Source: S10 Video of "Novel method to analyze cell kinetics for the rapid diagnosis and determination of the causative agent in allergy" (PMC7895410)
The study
The authors test an allergy assay (HiSAT) that films how human granulocyte-rich blood cells behave in a gradient of a patient's serum, or of medium in which a subject's lymphocytes were cultured with a suspected allergen.

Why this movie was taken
It belongs to a cedar pollen series. Here the sample is supernatant from lymphocytes of a subject without cedar pollen allergy, cultured for 48 h with 50 µg/ml cedar pollen extract; companion movies use a subject with the allergy and 0 to 50 µg/ml. The filmed cells are unlabelled granulocyte-rich cells from a volunteer without allergy, seen by transmitted light in an EZ-TAXIScan chamber. Single panel: cells are loaded in the lower well and the sample is added to the upper well, giving a gradient 250 µm long across an observation area 4 µm deep. The methods state one image every 2 min; the movie has 25 frames, but no clock or scale bar is visible in the frames seen, so its exact time span is unsure.

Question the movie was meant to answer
How do the cells behave over time when exposed to this supernatant?

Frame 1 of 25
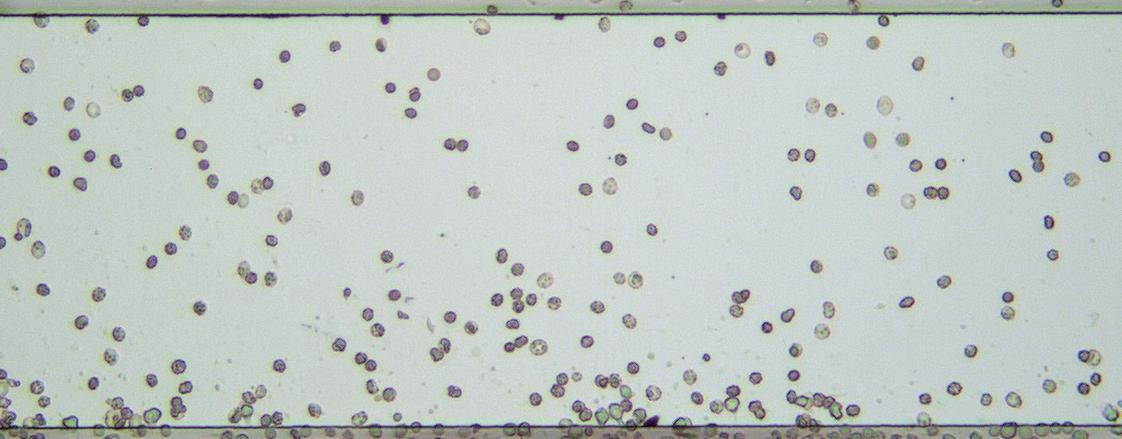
Two kinds of human blood cell share this slit, which at 4 µm is shallower than a rounded granulocyte. The preparation is granulocyte-rich, yet most cells already inside the gradient are round discs roughly 8–9 µm across, so they are probably residual red cells. The granulocytes, presumably mostly neutrophils with some eosinophils, are the few larger, granular cells at the loading edge. In other work, granulocytes read a chemoattractant gradient through G-protein-coupled receptors. Actin then polymerises into a leading edge on the side with more ligand while myosin contracts the rear, so a round cell elongates and crawls. Here the gradient comes from whatever lymphocytes of a subject without cedar pollen allergy released over 48 h with pollen extract, plus any leftover extract. The experiment asks whether that mixture makes the responder cells migrate, change shape or deteriorate.

At this point hardly any granulocyte has entered, though one or two at the loading edge already look irregular or trail a short tail, the first sign of polarity. The red cells are densest beside the loading well but lie scattered almost to the sample well. As they cannot crawl, they were probably carried in during loading. Most are compact and dark-rimmed; a paler, mottled minority may be flattened or crenated red cells, though a few could be other leukocytes.

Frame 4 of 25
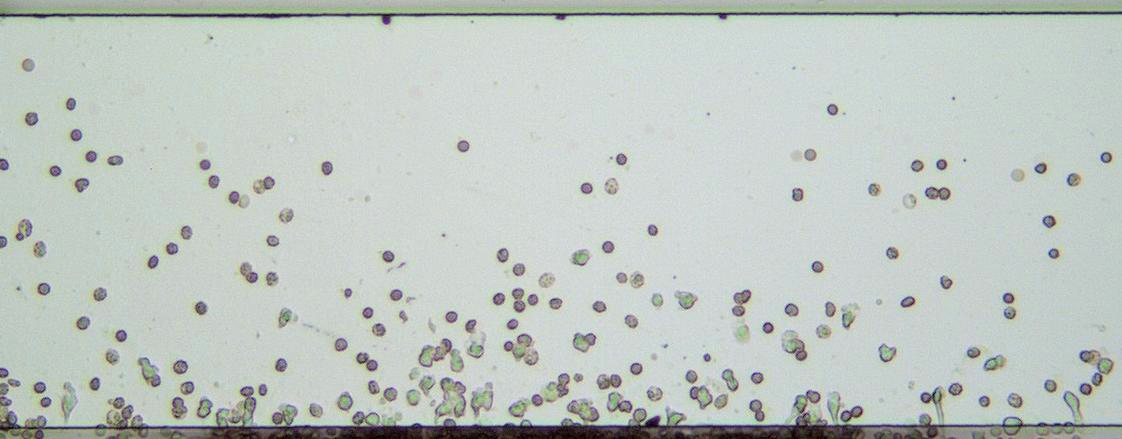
Two cell populations now behave differently. Granulocytes leave the loading well and crawl up the gradient. They start as irregular cells at its edge, then many carry a broad, thin front toward the sample and some trail a narrow tail, as expected if actin pushes the front and myosin retracts the rear. The farthest are about 40% of the way across, roughly 100 µm; at 2 min per image that is ordinary neutrophil speed. This suggests attraction by the supernatant, although stimulated random crawling out of a crowded well could contribute.

The red cells barely move but vanish as a wave from the sample side: the nearest 40 µm or so is clear of them by the third image and most of the next 40 µm by the fourth. Many contract to a smaller, smoother disc, then turn into pale ghosts in place while close neighbours stay dark. That fits sphering and lysis as sample diffuses in better than washing away. In the companion movies examined, including 50 µg/ml pollen with an allergic subject's lymphocytes, red cells persist, so pollen extract or the chamber alone is an unlikely cause. The lytic agent is unknown.

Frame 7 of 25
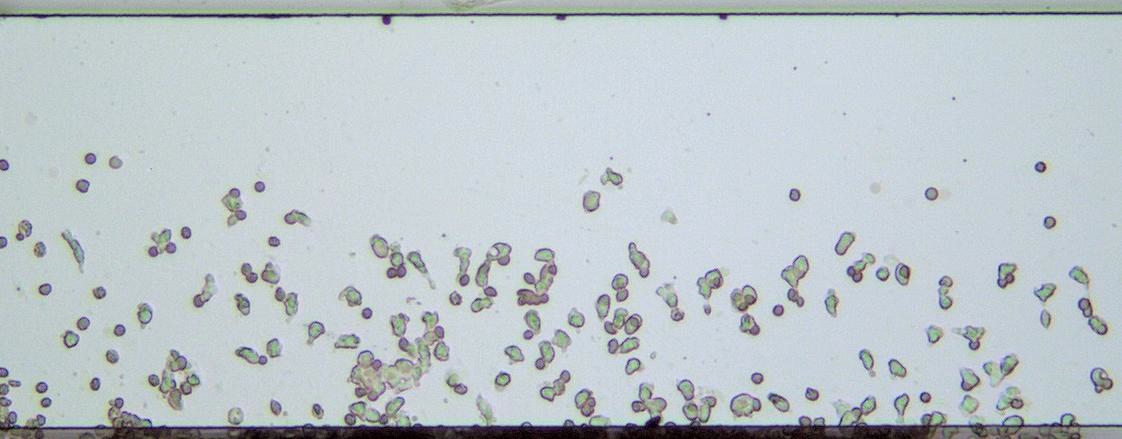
The granulocytes are now advancing into the gradient all along the loading side. Their leaders have gone from about 40% to 60% of the way across, roughly 50 µm in three images, or near 8 µm/min if images are 2 min apart. Many are elongated, with a broad front toward the sample and a narrow rear behind, which supports chemotaxis. In the companion movie without pollen, made with an allergic subject's lymphocytes, far fewer granulocytes have entered by this stage, so this supernatant probably stimulates entry. Some cells point sideways, however, and stimulated dispersal from the well remains possible.

As they crawl, they pick up the presumed red cells. Dark round cells that stayed still until a granulocyte arrived now sit against its body or rear, and one granulocyte gathers several into a rosette that then becomes a compact clump. Adhesion to the trailing rear would explain this; opsonisation by antibody or complement is only a guess, and engulfment is not clear. Isolated round cells still disappear ahead of the granulocytes, fitting continued lysis, but within the advancing crowd pickup also thins them. Near the loading well, some granulocytes have formed a spread cluster.

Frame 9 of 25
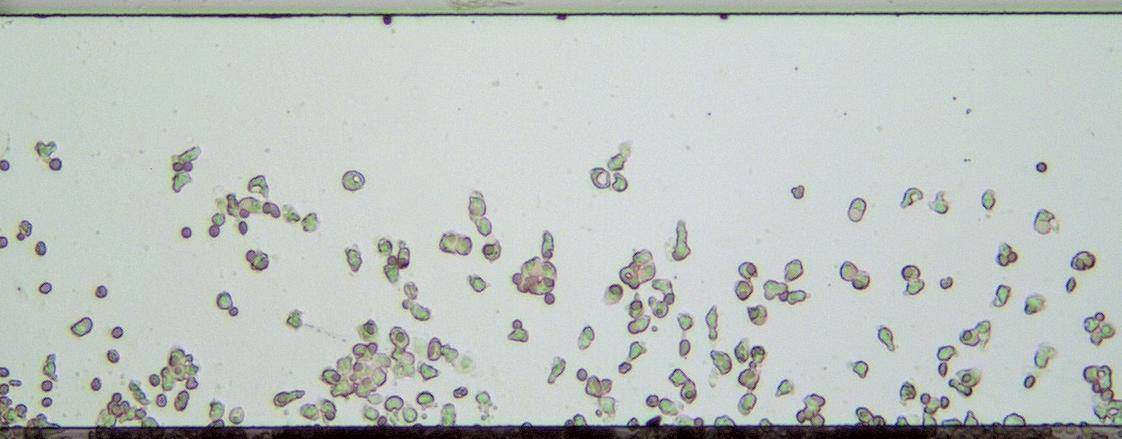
The granulocytes are now probably engulfing red cells as well as dragging them. Several contain a dark, sharply outlined round body within their own margin, and a few leaders have become rings or crescents around a large clear compartment. Phagocytosis of a red cell that then loses its haemoglobin would produce both, and would make engulfment likelier than it looked before. Overlap of two cells in the slit, or fluid-filled vacuoles from macropinocytosis, could also explain them.

Forward migration continues, but the front gains little. Leaders go from about 60% to 67% of the way across, while followers fill in behind; some remain elongated toward the sample with narrow rears. The central leader that became a ring hardly progressed, so a bulky meal may slow crawling, though this is a guess. The red-cell rosette now holds several granulocytes and stays put, and a second clump has formed beside it. Ahead of the crowd, isolated red cells still fade to ghosts in place, so lysis continues alongside uptake.

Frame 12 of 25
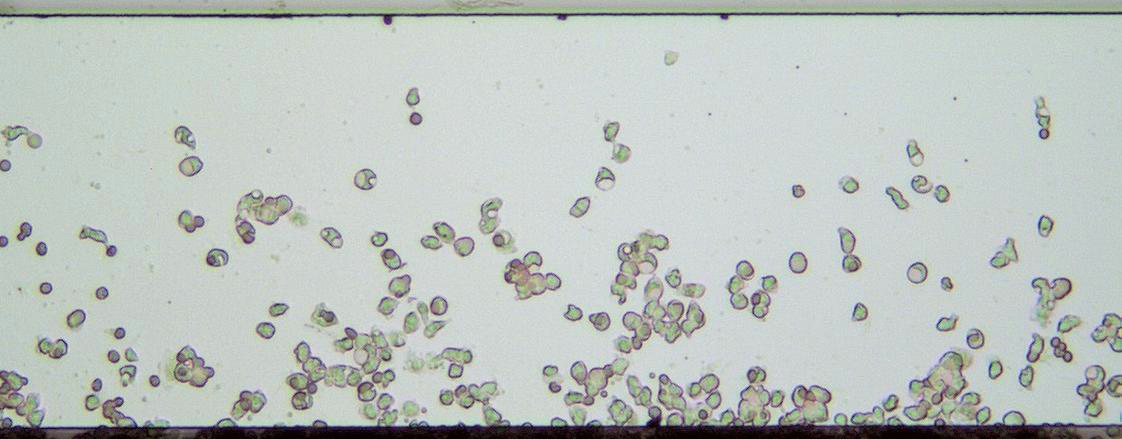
The granulocytes are splitting into a few fast migrants and a majority that bunch together. One small, thinly spread granulocyte with no visible cargo pulls ahead steadily, from about 67% to 90% of the way to the sample well, near 10 µm/min if images are 2 min apart. Two others tow red cells. One carries its cargo about 60 µm up the gradient in two images, near 16 µm/min, faster than the unladen cell; another reaches a previously motionless red cell and tows it about 20 µm. Adhesion at the rear therefore need not slow crawling. The granulocytes with large clear compartments barely move, which supports my guess that internal bulk slows them, although damage could do so too.

Behind them, elongated single cells become rounder and gather into groups, both mid-gradient and along the loading well. This could be neutrophil swarming, which relies on LTB4 released by the neutrophils themselves [PMC7372224]; sticky red cells, integrin adhesion or crowding could also bridge them. Local cell-cell cues may therefore now compete with the supernatant gradient.

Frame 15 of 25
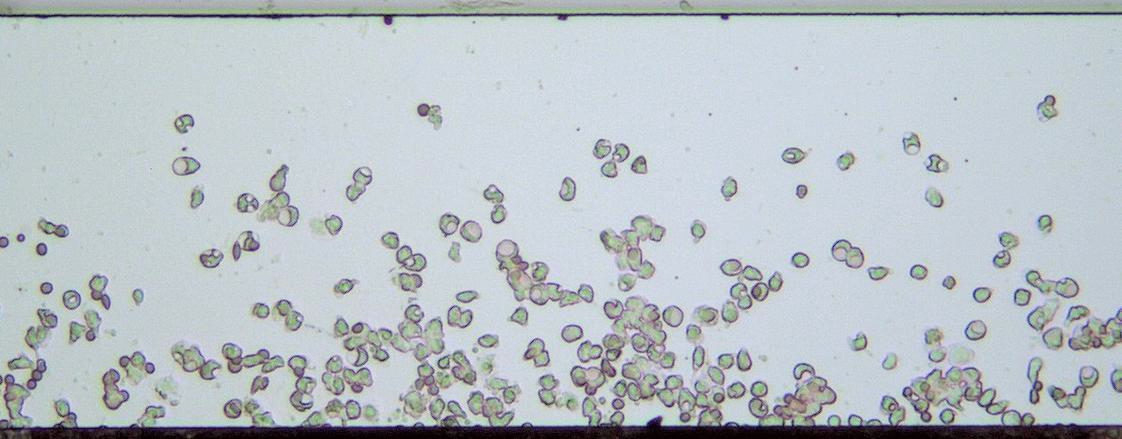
The granulocytes keep entering the gradient, but their clusters prove reversible. About a quarter of the way in from the loading well, a loose group packs into one mass with indistinct cell borders, then breaks up within an image or so into rounded or short, irregular cells. Such brief gathering fits a transient neutrophil swarm, in which LTB4 relay and adhesion could rise and then fade, though chance crowding remains possible. The red-cell rosette behaves differently: it persists and gains a chain of attached granulocytes. Red cells may bridge its core, while granulocytes stick to one another along the chain.

The fast migrant reaches the sample well, so the supernatant does not stop every cell. Most of the front, however, holds at roughly 75% of the way across while followers fill in behind. The faster of the two granulocytes that towed red cells stops beside its cargo at about 77%, whereas the other gains another 20 µm or so, so cargo alone does not decide who stalls. The few isolated red cells left mostly stay dark, suggesting that lysis has slowed.

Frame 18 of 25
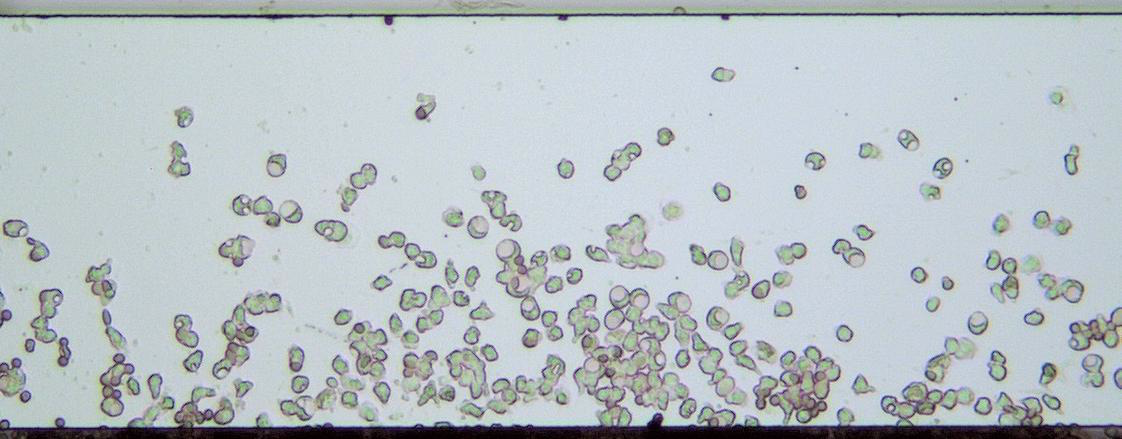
The granulocytes keep responding unevenly. One leaves a small group and crawls from about 64% to 86% of the way to the sample well, near 9 µm/min at 2 min per image. An attractive cue therefore probably still exists, though a single cell cannot prove it. Most leaders barely advance. One red-cell tower only swings round its cargo; the other's red cell overlaps its body and is then no longer visible, through engulfment, lysis or covering.

Clustering intensifies near the loading well, where granulocytes pack around ring-like cells and a second group condenses with dark red cells. The chain on the older rosette detaches while its core of red cells and ring cells stays, so red cells may hold only the core.

Ring-like granulocytes become more obvious in the crowd. Their clear compartments are often about twice as wide as a red cell, so swollen vacuoles or large blebs now seem likelier than one simply engulfed red cell. A few granulocytes lose their dark rims, among them the tower whose cargo disappeared and one in mid-gradient. One near the front alternates between pale and spread and rimmed and compact, so reversible flattening explains at least some paling better than membrane failure.

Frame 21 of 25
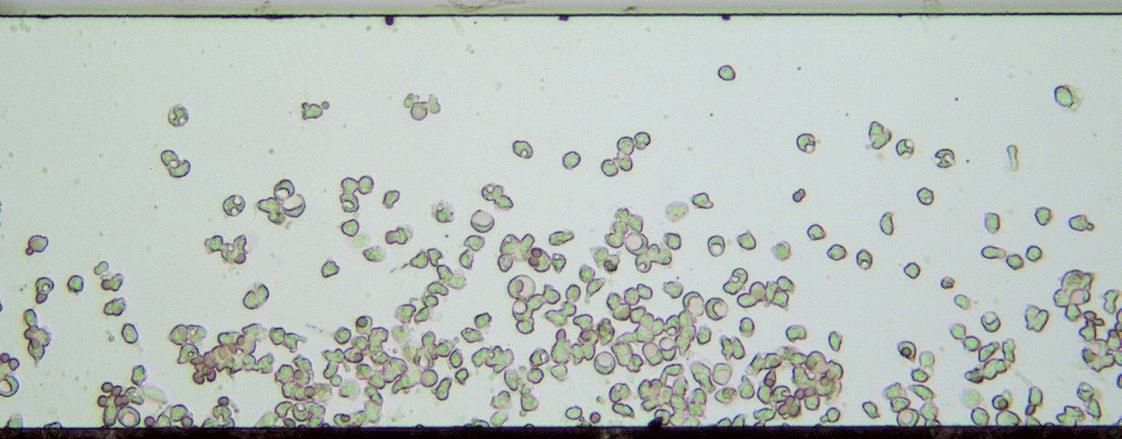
The granulocytes remain motile, but migration comes in short bursts. One elongated cell crosses from about 67% to 80% of the way to the sample well in a single image, near 15 µm/min at 2 min per image, then shortens and stops. Another probably climbs from about 65% to 80% in two images and settles against a pale, spread granulocyte near the sample well; a faint fringe of the pale cell remains beside it. The cell that had reached 86% also stays put and rounds up. Fading guidance, receptor desensitisation or injury could explain such stalls.

The older rosette's core now breaks up. Two of its red cells end up within one granulocyte's outline and move away with it, by engulfment, adhesion or overlap. One large clear compartment there collapses within an image, while others persist or enlarge. That suits dynamic vacuoles or blebs. In one, a red-cell-sized body stays inside the compartment throughout, perhaps an engulfed red cell losing haemoglobin, or the granulocyte's own displaced cytoplasm.

A mid-gradient mass that looked fused separates, whereas red-cell-rich clumps near the loading well persist. A pale granulocyte in mid-gradient stays pale and motionless, through prolonged flattening or membrane failure.

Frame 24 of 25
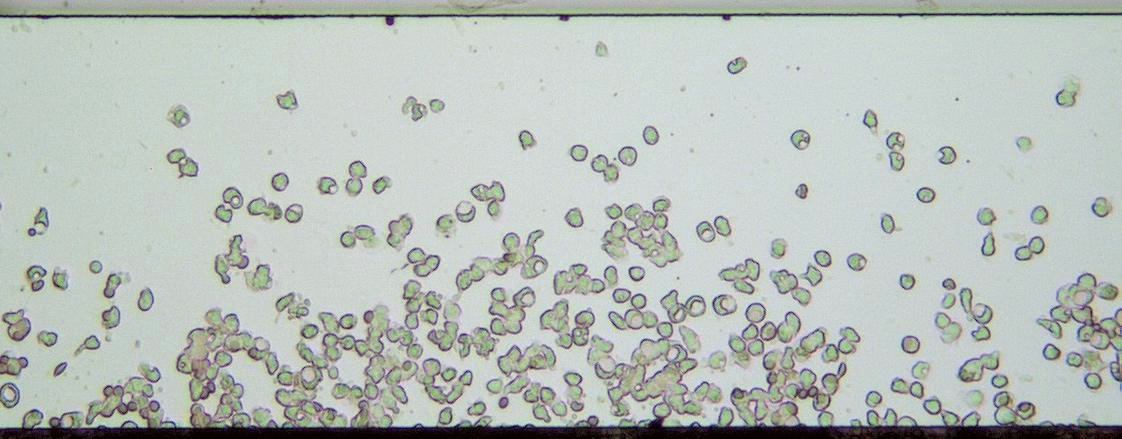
The granulocytes now spend their motility on regrouping more than on advancing. The front holds at about 75–80% of the way across. Behind it, the mid-gradient group loosens and packs again, and cells near the loading well merge into smooth masses with indistinct borders. Repeated short-lived swarming would fit, with local cues outweighing a weakening gradient. A pale granulocyte even enters from the sample-well edge and moves nearly 20 µm down the gradient, broad in front and narrow behind, so reversed crawling is likelier than passive drift.

The granulocyte that had stayed pale in mid-gradient regains a sharp rim and compact outline where it lay, so its paling was probably reversible flattening rather than membrane failure. Two red cells that had shared one granulocyte's outline separate within an image, one lying outside it, so that pair was probably overlapping or surface-bound. One clump near the loading well loses its distinct dark red cells, through lysis, uptake or covering, and another loosens.

A large clear compartment with a red-cell-sized body inside it lasts two more images, then shrinks or collapses, while a neighbour's persists, again favouring dynamic vacuoles or blebs.

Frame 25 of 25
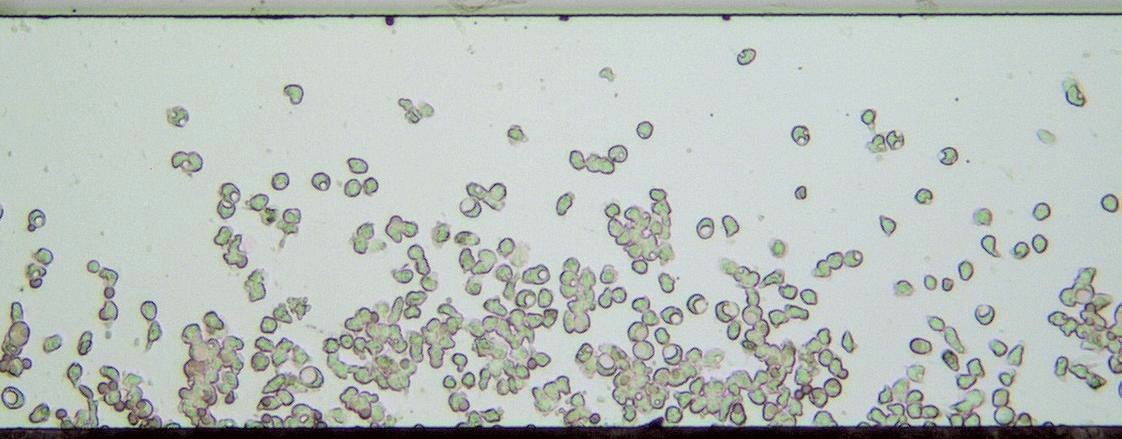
The granulocytes end the movie still motile but mostly exchanging neighbours. Between the mid-gradient and the loading well, a chain of granulocytes separates into single cells while adjacent small groups join into one column and broader masses form below. Several loose cells near the front also link into a short row. Because groups form and dissolve side by side with no common centre, swarming is hard to tell from reversible integrin adhesion between crowded, activated cells.

The front stays near 75–80% of the way across, and one cell beyond it gains only a few micrometres. The granulocyte that came back from the sample well crawls about 15 µm further down the gradient, changing shape. Several large clear compartments persist. A front cell without a sharp rim moves roughly 14 µm, so it is alive and probably spread thin rather than damaged.

Overall, the supernatant-exposed cells migrate early, then stall and cluster, with some vacuolating. Only about one-sixth of the granulocyte signal lies beyond halfway at the end, against well over half in the companion with an allergic subject's lymphocytes at the same pollen dose. Confinement alone therefore does not explain the stall, but the responsible component of this supernatant is unknown.

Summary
Human granulocytes crawl by extending an actin-rich front and contracting the rear, and in other work chemoattractant gradients orient this cycle. Assuming 2 min per image, the first image (0 min) shows mainly compact round cells, probably residual red cells, scattered through the gradient. They vanish as a wave from the sample side, nearly clearing its nearest third by 6 min, some paling in place as in lysis. Granulocytes meanwhile leave the loading well, their leaders reaching 40% of the way across by 6 min, 60% at 12 min and 67% at 16 min. They gather red cells on their surfaces, some towing them as fast as any unladen cell, and ring-like cells with clear compartments appear. From about 22 min most round up and cluster, although one migrant reaches the sample well by 26–28 min. Thereafter followers keep entering, but the front holds near 75–80% through 48 min and only about 10–16% of the granulocyte signal lies beyond halfway. Single cells still move in bursts, one crawls back down the gradient, clusters form and dissolve, and some cells pale, at least partly by reversible flattening. Fading guidance, adhesion and injury could all contribute to this stall.

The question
The movie answers it largely. Exposed to this supernatant, granulocytes polarise and migrate toward the sample early (frames 4–9), then mostly round up, stall and regroup (frames 12–25), while a minority develop large clear compartments (frames 9–25). Most stay intact in outline and many still move at the end, so wholesale death is not evident. The companions sharpen this. With an allergic subject's lymphocytes and no pollen, few granulocytes enter, so entry here is probably stimulated. With the same subject's lymphocytes and 50 µg/ml pollen, granulocytes reach the sample well by about frame 9, with 58% of their signal beyond halfway at frame 12 (11% here), stay largely elongated, and rarely form rings. The stall is therefore not simply confinement or pollen dose. Each condition is one movie, so differences between subjects, cell batches and culture media remain possible, and chemotaxis is not separated from stimulated random crawling.

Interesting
1. Red cells disappear early, sample side first, many contracting before becoming ghosts (frames 1–7), yet persist in the companion movies examined. Lysis specific to this supernatant is likely; its agent is unknown. Antibody and complement carried over from the subject, for example through a blood-group mismatch, could both lyse red cells and make them stick to granulocytes, but this is a guess; low osmolarity is another. Test washed, blood-group-matched and mismatched red cells alone with supernatant, heated supernatant and fresh medium, measuring haemoglobin and osmolarity.

2. Granulocytes form clear compartments, often about twice as wide as a red cell, that persist, enlarge or collapse (frames 9–25). Vacuoles or blebs are likelier than simply engulfed red cells, though one holds a red-cell-sized body for several images. They accompany lysis in this sample, so a shared membrane-injuring or osmotic cause is possible. In fibroblasts, hypotonic vacuoles become visible only after about 30 min and enlarge over hours [PMC11599563], slower than here. I am confident of the compartments, not their origin. Add fluid-phase dextran, a membrane dye and a viability dye, with and without macropinocytosis inhibitors, and adjust osmolarity.

3. Clusters assemble and separate without a common centre while the front stalls (frames 12–25). Activated integrins could bind crowded cells reversibly, or brief LTB4 signalling could draw them together. Clustering is certain, its mechanism unsure; since cells in the companions cross in dense crowds, crowding alone is a weak explanation for the stall. Block β2 integrins or the LTB4 receptor BLT1, vary loading density and remove red cells.

